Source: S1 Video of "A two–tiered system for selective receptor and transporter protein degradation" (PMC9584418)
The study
The authors use live budding yeast (Saccharomyces cerevisiae) and isolated vacuoles to ask what happens to surface transporter and receptor proteins when ESCRT genes, which sort endocytosed proteins into multivesicular bodies, are deleted.

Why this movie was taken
It follows a live vps36Δ cell (lacking an ESCRT-II subunit) 10 minutes after methionine addition, which triggers endocytosis of the methionine transporter Mup1. Mup1 carries pHluorin on its cytoplasmic end, a GFP variant whose fluorescence is quenched at acidic pH, as in the vacuole lumen. FM4-64 stains vacuole membranes. Imaging is by HILO fluorescence microscopy, in a cross-section about 1 µm into the sample, at 30°C. Three unlabelled panels show the same field: two inverted greyscale single channels (dark = signal), probably pHluorin at left and FM4-64 in the middle, and a colour merge at right, probably pHluorin green and FM4-64 red. The cell outline is not shown. The movie has 21 frames; frame interval and scale are not given.

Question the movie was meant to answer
How do the vacuole membranes change over time, and where is the Mup1-pHluorin signal relative to them?

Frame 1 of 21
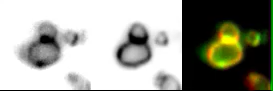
Two docked vacuoles, one large and one small, lie in this vps36Δ cell, pressed together along a broad boundary but not yet fused: FM4-64 outlines each and crosses the contact between them. Normally, methionine triggers ubiquitination and endocytosis of Mup1, and ESCRTs bud it into vesicles inside the endosome, which are delivered to the vacuole lumen for degradation. Without ESCRT-II that budding fails, so Mup1 should stay on limiting membranes with its pHluorin facing neutral cytosol, still fluorescent.

Mup1-pHluorin here follows the vacuole rims and is strongest at the boundary. Two apposed membranes would raise the signal there anyway, and both signals are at the display ceiling, so selective enrichment cannot be judged. A second Mup1 focus sits on the far rim of the large vacuole, centred on the membrane, where FM4-64 is no brighter than on ordinary rim. It may be a Mup1-rich patch of vacuole membrane or an endosome docked against it. Mup1 haze also lies over the lumens and in a crescent beyond the rim that FM4-64 does not mark. This is probably out-of-focus membrane, including Mup1 that has not reached the vacuole.

In other yeast work, docked vacuoles fuse around the rim of their boundary, releasing the encircled membrane into the lumen as an intralumenal fragment (PMC6299085). The movie can test whether this happens here and takes Mup1 inside, bypassing ESCRTs.

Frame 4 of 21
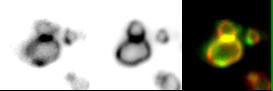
The two vacuoles stay docked but unfused: FM4-64 still spans the whole contact, so their lumens remain separated and no membrane has been released inward. Mup1-pHluorin persists along most of this boundary as a broad bar. The bar looks a little more even than at first, but its signal is at the display ceiling, so its internal distribution cannot be read. Because pHluorin is still bright, most of this Mup1 tag still faces near-neutral cytosol.

The far-side Mup1 focus stays at one place on the large vacuole's rim, neither spreading along the membrane nor leaving it. A stable membrane domain or a tethered endosome would both do this.

Mup1 is most mobile at the separate small FM4-64-ringed compartment. Its patch shifts from the side away from the docked pair, along one edge, to the side facing them, while the ring largely stays put. An endosome is probably moving around a small vacuole, though Mup1 redistributing within one membrane, or the compartment rotating between channel exposures, is also possible.

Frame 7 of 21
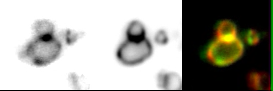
The two vacuoles remain docked without fusing, and FM4-64 still fills the whole contact between them, so no boundary membrane has been released into a lumen. Mup1-pHluorin has changed modestly within this stable contact: the two-lobed bar has drawn in by about a fifth to a more compact patch as one side weakens, while the FM4-64 band keeps its width. Part of this is general dimming, because Mup1 fades everywhere, including in a neighbouring cell's vacuole. The one-sided loss still suggests that Mup1 is unevenly spread across the boundary. Mup1 may be moving laterally in the apposed membranes. Alternatively, part of this signal may belong to Mup1-rich endosomes lodged beside the contact, shifting or overlapping in projection.

The far-side Mup1 focus stays in place, and its fading roughly keeps pace with the rim, so bleaching can explain it. Another focus on the large vacuole's flank brightens at frame 5 and then fades, probably an endosome moving through the thin optical section, since the nearby rim gains no lasting signal. Around the small compartment, Mup1 keeps rearranging without a consistent direction, which argues against steady orbiting.

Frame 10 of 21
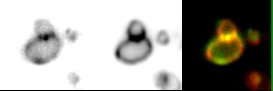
The two vacuoles are still docked and unfused: FM4-64 fills the same broad contact throughout, and no membrane fragment appears in either lumen. Within that contact, Mup1-pHluorin spreads sideways, gathers again, and then appears as a central focus with weaker spots on either side. This repeated rearrangement within a stable boundary favours several small Mup1-rich domains or endosomes over one uniform sheet. The FM4-64 band is thick, saturated and bulges slightly into the large vacuole, so it may include a class E compartment wedged at the junction as well as the two docked membranes. The weaker Mup1 signal does not show acid quenching, because bleaching or focus could also cause it.

At the small compartment, Mup1 brightens on the far side, then shows foci on opposite sides, then fades, while its FM4-64 ring persists. Separate endosomes passing through the optical section probably explain this better than one patch circling. The large vacuole's far-side focus remains anchored.

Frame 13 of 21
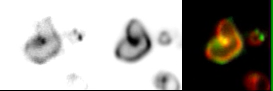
The docked vacuoles have begun to fuse. The FM4-64 boundary still spans the contact at frame 11, but by frame 12 it has come away from the side facing the small compartment and contracted into a thick mass. By frame 13 the outer membranes on that side form one smooth wall, and the lumens appear joined past the mass, which is still attached on the opposite side. This fits fusion at the boundary's edge, with the freed membrane folding inward as a forming intralumenal fragment, although a tilt of the contact could contribute. The new wall brightens in FM4-64 just below the opened edge without a matching rise in Mup1, perhaps because slack membrane gathers there.

Mup1-pHluorin, resolved into two foci in the boundary at frame 11, moves inward with this membrane, so ESCRT-independent internalization is plausible but not yet complete. Its tag stays bright while Mup1 in a neighbouring vacuole fades, probably because it still faces cytosol, either open or trapped between the paired membranes. In the paper's vps27Δ movie, a persistent bright body stays on the wall while the boundary swings free. Here the bright signal moves with the boundary, which weakens the earlier idea that a separate class E compartment supplied much of it.

Beside the small compartment, a bright Mup1 focus lies at the outer edge of the FM4-64 ring, supporting a separate endosome.

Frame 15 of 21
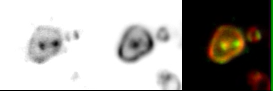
The two vacuoles have fused into one, and the former boundary is becoming an intralumenal fragment. At frame 14 the FM4-64 mass draws away from the wall where it was still attached, and the docking notch there nearly vanishes. The release is not yet clean: weak FM4-64 continues back to that wall, and a diffuse FM4-64 bridge now reaches the opposite wall, facing the small compartment, which is thick and bright. By frame 15 both links have weakened, one continuous membrane surrounds the fragment and the vacuole is rounder, as expected once the lumens are shared. The bridge may be part of the fragment or slack wall membrane seen obliquely, so a remaining attachment is possible.

Mup1-pHluorin flanks the mass as two foci in frame 14, at the ends nearest the two bridges. In frame 15 one focus overlaps the fragment and the other lies at the inner face of the bright wall. The overlapping focus supports ESCRT-independent internalization. The other could be another part of the released membrane, or a domain or endosome at the vacuole surface.

Internalized Mup1 can stay bright because a sealed fragment would hold its tag in trapped cytosol, shielded from lumenal acid. The fragment's FM4-64 weakens, but focus could explain this, so breakdown is not shown.

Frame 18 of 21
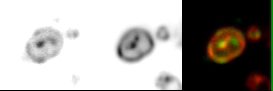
The fused vacuole's outline keeps smoothing while the released membrane moves within its lumen as an apparently free intralumenal fragment. The bright patch on the wall facing the small compartment fades at frame 16, and lumen-level FM4-64 now separates the fragment from that wall. FM4-64 shows the fragment as a compact oblong at frame 16, an oblique bar at frame 17, then two joined lobes at frame 18. A tumbling or flexing membrane sheet probably explains this better than breakdown: its FM4-64 recovers at frames 16–17 before falling again, as expected if it turns through the thin section. A shallow kink remains in the wall, so it is still relaxing.

Mup1-pHluorin stays bright towards one end of the fragment through these changes, strengthening the case for ESCRT-independent internalization and for a distinct Mup1 domain, although a lag between channels could exaggerate the offset. The tag is probably still shielded from lumenal acid.

The second Mup1 focus moves away from the wall, then becomes dimmer and more diffuse. It has no matching FM4-64 peak, so an endosome above or below the vacuole remains plausible. However, the two foci stay a roughly constant distance apart, about a third of the vacuole's width, while both shift relative to the wall. They may therefore belong to one moving structure whose other end is mostly out of focus. Its dimming could reflect defocus, bleaching or quenching.

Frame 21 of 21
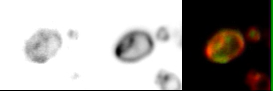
The fused vacuole now has a smooth, oval outline, and the Mup1-pHluorin on its intralumenal fragment is lost and then partly regained. At frame 19 the fragment is one compact FM4-64 body with Mup1 at one end. At frame 20 weaker FM4-64 remains but Mup1 there is no brighter than in the rest of the lumen. At frame 21 a dimmer, broader Mup1 patch again follows the internal FM4-64, at nearly twice the level of the rest of the lumen, while rim Mup1 hardly changes. Quenching in a ruptured fragment would not be expected to reverse, so movement through the optical section or a change in tilt is the likelier cause of the loss, although some quenching or bleaching could still contribute to the weaker signal.

At frame 21, diffuse FM4-64 links the fragment to a brighter wall patch at the pole away from the small compartment. This may be a tilted sheet drifting against the wall, but it makes the fragment's earlier "apparently free" state less certain.

The long-standing far-side Mup1 focus on the rim brightens at frames 19–20, still without a matching FM4-64 peak, then spreads into a weaker cap. Mup1 may be arriving there, or that patch may be moving into focus. Another focus flashes beside the small compartment at frame 20, probably an endosome. The movie ends with Mup1 internalization supported, but degradation unproven.

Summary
In yeast, ESCRTs normally sort ubiquitinated Mup1 into endosomal vesicles destined for the vacuole lumen. In this vps36Δ cell that route is blocked, and Mup1-pHluorin remains fluorescent on vacuole rims and in foci on or near them, some of which are probably endosomes. Timing is by frame number only, because no interval is given.

Two vacuoles stay docked through frame 11, with FM4-64 spanning their contact while Mup1 rearranges within it. At frames 12–13 the boundary detaches on one side and the lumens appear to join, as expected for fusion at the boundary's edge. The other attachment loosens at frame 14, when a diffuse FM4-64 bridge also reaches the opposite, brightened wall. These links weaken at frame 15 and the bridge is gone by frame 16, leaving one continuous membrane around an intralumenal fragment carrying Mup1. The fragment changes shape through frame 18 while the vacuole outline smooths, which probably reflects tumbling or flexing. Its Mup1 is lost at frame 20, but a weaker, broader Mup1 signal follows the internal FM4-64 again at frame 21, when diffuse FM4-64 links the fragment to the wall. Docking and fusion thus appear to move some Mup1 inward without ESCRT-II. This matches earlier work in which the transporter Hxt3 entered the lumen on such fragments in vps36Δ cells (PMC6299085).

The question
The movie answers the question partly. The membrane changes are fairly clear: two docked vacuoles (frames 1–11) fuse (12–15) into one vacuole holding an intralumenal fragment (16–21, possibly touching the wall at the end). Mup1-pHluorin lies on the rims and most strongly at the boundary, then overlaps the membrane moving inward (13) and the fragment (15–19, weakly at 21), while some stays on the outer membrane and in separate foci. This supports ESCRT-independent internalization. Selective sorting is unproven, since two apposed membranes double the signal and FM4-64 at the boundary is above the display range. A single optical section cannot show that the fragment is fully detached. The partial return of Mup1 at frame 21 favours movement or tilt over lysis as the cause of its loss at frame 20, so degradation is not shown.

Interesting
1. Mup1 forms compact foci within the wider FM4-64 boundary (frames 7, 10 and 11) and sits towards one end of the fragment (16–19). A second focus keeps a nearly constant distance from it after fusion, about a third of the vacuole's width, but lacks FM4-64 from frame 16. Both may be Mup1-rich domains of one moving membrane, or endosomes may overlap the vacuole. Confidence is moderate for compact foci and low for their linkage. Simultaneous two-colour volumes with an endosome marker and a resident vacuole membrane protein would separate these.

2. A pole of the large vacuole, away from the small compartment, is repeatedly rich in FM4-64 but poor in Mup1, while a Mup1 focus persists on a neighbouring stretch of rim through the movie. The paper's vps27Δ movie shows a different pattern: a body on the vacuole wall is bright in both signals and stays there after fusion. The pattern here could be membrane segregation or an attached compartment. Confidence is low to moderate, because channel offset could contribute. Channel-registration beads, a class E marker and correlative electron microscopy would help.

3. The fragment's Mup1 stays bright for several frames after fusion although Mup1 in a neighbouring vacuole fades. The tag may be shielded in trapped cytosol until the fragment lyses, but no lysis is established here. Confidence is low to moderate for shielding. Volume imaging with a pH-insensitive second tag would test this. A comparison of cells with and without the protease Pep4 or the lipase Atg15, which is needed to break down other vesicles inside the vacuole (PMC10453639), would show whether the fragment is later broken open.

